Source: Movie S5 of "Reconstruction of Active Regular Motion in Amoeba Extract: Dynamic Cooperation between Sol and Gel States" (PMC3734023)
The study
The authors prepare two fractions from Amoeba proteus, a cytosolic extract (rich in actin, poor in myosin) and an actomyosin fraction (rich in myosin, with moderate actin). They put the two together with ATP, watch the movement that results, and study the mechanical properties of the material.

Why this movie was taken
It is one of four recordings of the actomyosin fraction at different flow speeds; this is the slowest. No living cell is filmed. A silicone chamber, with a narrow channel joined to a triangular space, was immersed in cytosolic extract and the actomyosin fraction was injected into it. The view is of material in the narrow channel. The bright spots are 1 µm fluorescent polystyrene beads added as flow tracers; actin and myosin are not labelled. Real-time confocal microscopy, single greyscale panel, 10 frames, played at normal speed; frame interval not stated. Scale bar 50 µm.

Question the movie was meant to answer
How do the beads move at different positions across the width of the channel, and how does their speed vary with position?

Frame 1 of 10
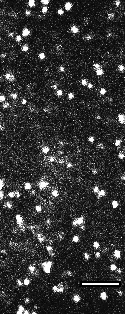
The actomyosin fraction fills a narrow channel here, standing in for the cytoplasm of *Amoeba proteus* with no membrane, nucleus or cell around it. In a living amoeba, myosin pulling on crosslinked actin is thought to contract the gel-like cortex and drive the more fluid endoplasm along the cell. In this model, the myosin-rich fraction meets an actin-rich extract, and with ATP the motors can pull on filaments and remodel the network.

The beads probe how that material deforms. A simple viscous fluid pushed through a channel should be fastest at mid-channel and slow smoothly to near zero at the walls. A material with a yield stress, such as a weakly crosslinked network, could instead move as a solid-like core, with shear confined near the walls.

At this moment the material carries beads across the whole imaged width, singly and in small clusters, with no bead-free lane to suggest a separated phase. Faint beads probably lie outside the focal plane, and blur makes all of them look larger than 1 µm. Most bright beads are compact rather than streaked, which fits slow flow or rest, but one frame cannot give direction or speed. Actin and myosin are unlabelled, so network structure must be inferred from bead motion.

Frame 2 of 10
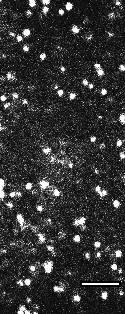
The actomyosin fraction is flowing coherently along the channel. Nearly all trackable beads advance the same way, parallel to the short side of the field, so the long side probably spans the channel's width. Neighbours, including pairs and clusters, largely keep their spacing, which argues against independent Brownian motion, but both a crosslinked network and a slow viscous fluid could carry them this way.

Using the scale bar, beads in the central part of the width move roughly 2 µm, and those nearest the two margins a little over 1 µm. If the frames are about 0.07 s apart, as the stated peak speeds of the faster sibling recordings imply, the centre is already flowing at roughly 25 µm/s. The slower sides suggest drag from the walls, but one interval is too short to tell a rounded profile from a flat core with shear at its edges.

Myosin pulling on actin with ATP may be driving this flow, though pressure left from the injection could also contribute. Changes in the faint beads could be focus or noise, so I do not read them as network remodelling.

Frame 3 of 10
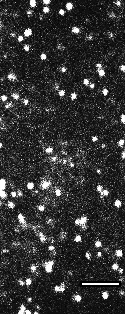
The actomyosin fraction keeps flowing the same way along the channel, and the speed difference across its width has now appeared in two successive intervals, so it is more likely real. Beads around mid-channel advance about 2 to 3 µm, those between the middle and either side about 1.5 to 2 µm, and those nearest the two margins about 1 µm. This slightly favours shear spread across much of the width over a rigid core with shear only at its edges. Pixel-level error still leaves room for a blunted profile.

The outermost beads are not at rest. Either the walls lie beyond the imaged field, or the material slips along them.

Bead pairs and the hazy oblique chain of beads travel forward largely intact. Residual actomyosin crosslinks could hold them together, but slow shear over such short distances would also barely separate them. The flow shows no reversal or abrupt local contraction, so myosin's contribution remains inferred.

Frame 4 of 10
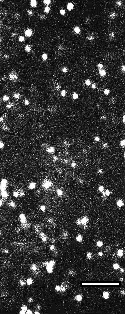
The actomyosin fraction continues to flow, with most layers moving slightly farther than in the previous interval, so whatever drives it is still acting. The margins share the increase, so uneven frame timing could account for it. At this scale viscosity overwhelms inertia, and the material could not coast once the force stopped. Sustained myosin pulling on actin is a plausible source, but residual injection pressure or elastic relaxation of a crosslinked network would look the same over so few frames.

The speed gradient holds for a third interval: beads around mid-channel advance about 2 to 3 µm, and those near both margins about 1 to 1.5 µm. Many beads well away from the centre line still move about 2 µm, so the profile may be somewhat blunted.

Spread over roughly 200 µm from centre to margin, this difference is less than 1% shear strain in one interval. Intact bead pairs and the unchanged tilt of the oblique chain are therefore expected in either a fluid or a gel, and do not demonstrate crosslinks.

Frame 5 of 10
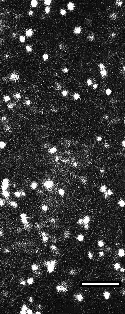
The actomyosin fraction keeps flowing the same way, and this interval shows its shear more clearly. Beads around mid-channel advance about 2 to 3 µm, those partway out about 1.5 to 2.5 µm, and those nearest the margins about 0.5 to 1.5 µm. Because speed falls in intermediate steps, layers well away from the walls are probably sliding past one another. This weakens the idea of a rigid core filling most of the width, although a narrower unyielding core, perhaps the middle quarter, would fit within measurement error.

Along the direction of flow, beads farther downstream in the central half advance slightly more, by under 1 µm per 100 µm, so this stretch is being drawn out a little rather than shortened. If myosin is pulling on actin to drive this flow, any shortening lies outside the field or is hidden by this stretch. Residual injection pressure remains possible, and beads at different depths could contribute to the difference.

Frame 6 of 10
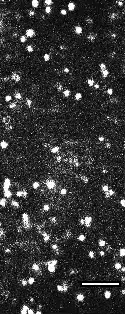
The actomyosin fraction is still being sheared across much of the channel's width, and its flow is roughly symmetric about mid-channel. Beads near the middle advance about 2.5 to 3 µm, those partway out about 1.5 to 2.5 µm, and those near the margins about 1 µm. This graded fall resembles the rounded profile of a viscous fluid, so any actin network here is probably yielding to the stress through most of the width. A small unyielding core remains possible, because even a viscous profile would vary by less than a pixel across the middle quarter.

Mid-channel speed is about 40% above its value in the first interval, while the margins have not sped up, so uneven frame timing cannot explain the rise. The core is gaining speed on the outer layers, through softening or a growing drive; the movie does not separate myosin contraction from injection pressure.

Accumulated shear averages a few percent. An elongated bead cluster partway out is turning to lie more squarely across the flow, as its mid-channel end catches up with its outer end. That is what shear should do to it, and no network rearrangement is needed.

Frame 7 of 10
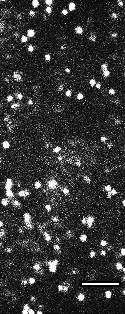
The actomyosin fraction continues to flow with a rounded, viscous-like profile, and its core is now about 45% faster than in the first interval. Beads around mid-channel advance about 2.5 to 3 µm, the fastest over 3.5 µm, those partway out about 1.5 to 2.5 µm, and those near the two margins about 1 µm. Speed falls gently near the centre and more steeply partway out, then levels off toward the margins, where beads outrun the parabola that fits the rest. The walls therefore cannot be placed by extending the curve. They may lie well outside the field, or the outer layers may slip along them as slower, less-deformed material.

A soft crosslinked gel held at the walls could bow elastically into a similar curve, but under constant drive it should slow as its resistance builds. Mid-channel speed has instead risen, which favours flow, with any actin crosslinks probably sparse or turning over. With only several percent average strain so far, a gel yielding under a growing load is not excluded. Nothing here identifies myosin as the driver.

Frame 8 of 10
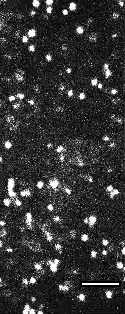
The actomyosin fraction's core is still gaining speed while its outer layers keep theirs. Beads around mid-channel advance about 2.5 to 3.5 µm, over one and a half times their first-interval step, those partway out about 1.5 to 2.5 µm, and those near the margins about 1 µm.

The layers are not strictly parallel. Since the first frame, beads partway out on one side have drifted about 2 to 2.5 µm toward mid-channel and those opposite about 1 µm, while downstream beads in the central half have tended to travel farther than upstream ones. In a reconstituted actomyosin gel in a channel, contraction can detach the network from the walls and draw it in mainly radially (PMC5067607). Here the slight narrowing comes with stretching along the flow, which suits nearly volume-conserving flow into a faster or narrower stretch better than a gel shrinking in place. Weak contraction is not excluded.

The graded speed still fits viscous-like shear, with actin crosslinks probably too few or too short-lived to hold the layers together. The elongated cluster partway out stays intact but now lies nearly square across the flow, turned by the shear along its length.

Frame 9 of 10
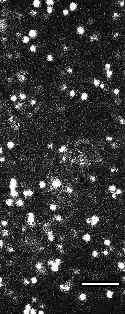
The actomyosin fraction is still yielding as layers, and its core runs about 60% faster than at the start while the margins have not sped up. Mid-channel beads advance mostly 2.5 to 4 µm, those partway out 1.5 to 3 µm, and those near the margins about 1 µm. Accumulated strain averages under 10% from centre to margin but locally reaches about 20% partway out, and it is not visibly stiffening the material. This fits viscous-like or softening flow better than a wall-anchored elastic gel. Any actin crosslinks are probably sparse, or release fast enough to relax stress.

The margins are not perfectly matched. At similar distances from mid-channel, the outermost beads on one side move slightly faster. An off-centre view or unequal wall slip could explain this.

Most bead groups travel intact. The mid-channel haze looks broader, probably from beads outside the focal plane rather than local contraction. A rising drive would also speed the flow, but in a simple fluid it should speed every layer in proportion, which the margins do not show. Nothing here distinguishes myosin pulling from injection pressure.

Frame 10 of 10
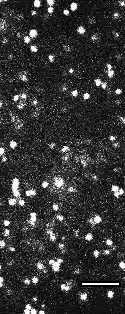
The actomyosin fraction ends the movie still flowing as sheared layers, fastest at mid-channel. Central beads advance about 2.5 to 4 µm, those partway out about 1.5 to 3.5 µm, and those near the margins still only about 1 µm. The core has nearly doubled its first-interval speed while the margins have gained nothing, so the rise is real change in the flow and not uneven frame timing. The material is neither stiffening nor recoiling under accumulated strain; softening of the core, or a growing drive acting on a material that yields more easily there, would fit.

Taken together, the intervals show a rounded, viscous-like profile. Any actin network here probably yields across most of the width, although a small central plug and some wall slip remain possible. Some neighbouring beads advance unequally, narrowing a pair near mid-channel. They may sit at different depths and so in different layers of shear, and local contraction need not be invoked. The movie describes how the material flows; whether myosin drives that flow would need tests such as ATP removal or myosin inhibition.

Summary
In living amoebae, myosin is thought to contract crosslinked actin at the cell surface and drive the more fluid cytoplasm forward by pressure (PMC9986612). Here the extracted actomyosin fraction flows along a channel in one direction throughout frames 1–10. Over the movie, mid-channel material advances about 19–28 µm, while material near both margins advances only about 7–11 µm. The frame interval is not stated, but the peak speeds given for the three faster sibling recordings imply about 0.07 s, if all share one frame rate. The clip would then last only about 0.6 s, with mid-channel speed rising from roughly 25 to 50 µm/s and margins near 14 µm/s.

The central material nearly doubles its speed, from about 1.8 to 3.5 µm per frame (the fastest beads exceed 4), while the margins stay near 1 µm per frame. Uneven frame timing therefore cannot explain the acceleration. The profile is more bell-shaped than parabolic: shear is steepest partway out, reaching roughly 25% locally, and weak near the margins. The material is probably not a simple uniform fluid, and its faster core may be yielding or softening. Neither network structure nor myosin's contribution is directly visible.

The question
Beads move nearly parallel along the channel, fastest near mid-channel and progressively slower toward both sides. Between frames 1 and 10, mid-channel beads typically travel about 24 µm (19–28), those partway out mostly 16–23 µm, those farther out 10–16 µm, and the outermost about 7–11 µm. The fall is smooth. In the fastest sibling recording, whose legend describes slipping interfaces, bead motion instead jumps from about 3 to 13 µm per frame within some 20 µm. No such break appears here. The movie answers the qualitative question clearly; comparing frames 1, 3, 6, 8 and 10 shows the gradient best. It answers the quantitative question only partly: absolute speed rests on an inferred interval, the walls are not identifiable, and neighbouring mid-channel beads can differ by 8 µm in total travel, probably because they lie at different depths. A small plug and wall slip remain possible.

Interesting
1. The core accelerates progressively through frames 1–10 while the margins do not. Yielding, shear-thinning or a gel-to-sol change could do this, as could rising drive in such a material. The pattern is fairly certain, the cause is not, and the clip is probably too short to show whether the drive persists. Rheometry at controlled stress, with and without actin-crosslink stabilisers, would test it.

2. Shear concentrates partway out, leaving slower, less-deformed outer layers. An elongated bead cluster in one shear zone turns by about 30° as its mid-channel end catches up, mostly in frames 5–10, an independent sign of local shear. The outer layers could be gel-like, loosely recalling an amoeba's ectoplasm around flowing endoplasm. I am fairly sure of the pattern and unsure of the analogy. Labelled actin and depth-resolved bead tracking could test it.

3. Beads partway out drift toward mid-channel, about 2–5 µm on one side and 0.5–2.5 µm on the other, while downstream beads in the central half travel farther, by about 5 µm per 100 µm. Narrowing combined with stretching suits converging, volume-conserving flow better than a gel shrinking in all directions, though weak contraction could be superimposed. In the sibling recording of labelled actin, contraction takes tens of seconds, far longer than this clip probably lasts. The drift is fairly certain, its cause not; imaging the walls and comparing ATP removal or myosin inhibition at matched pressure would help.

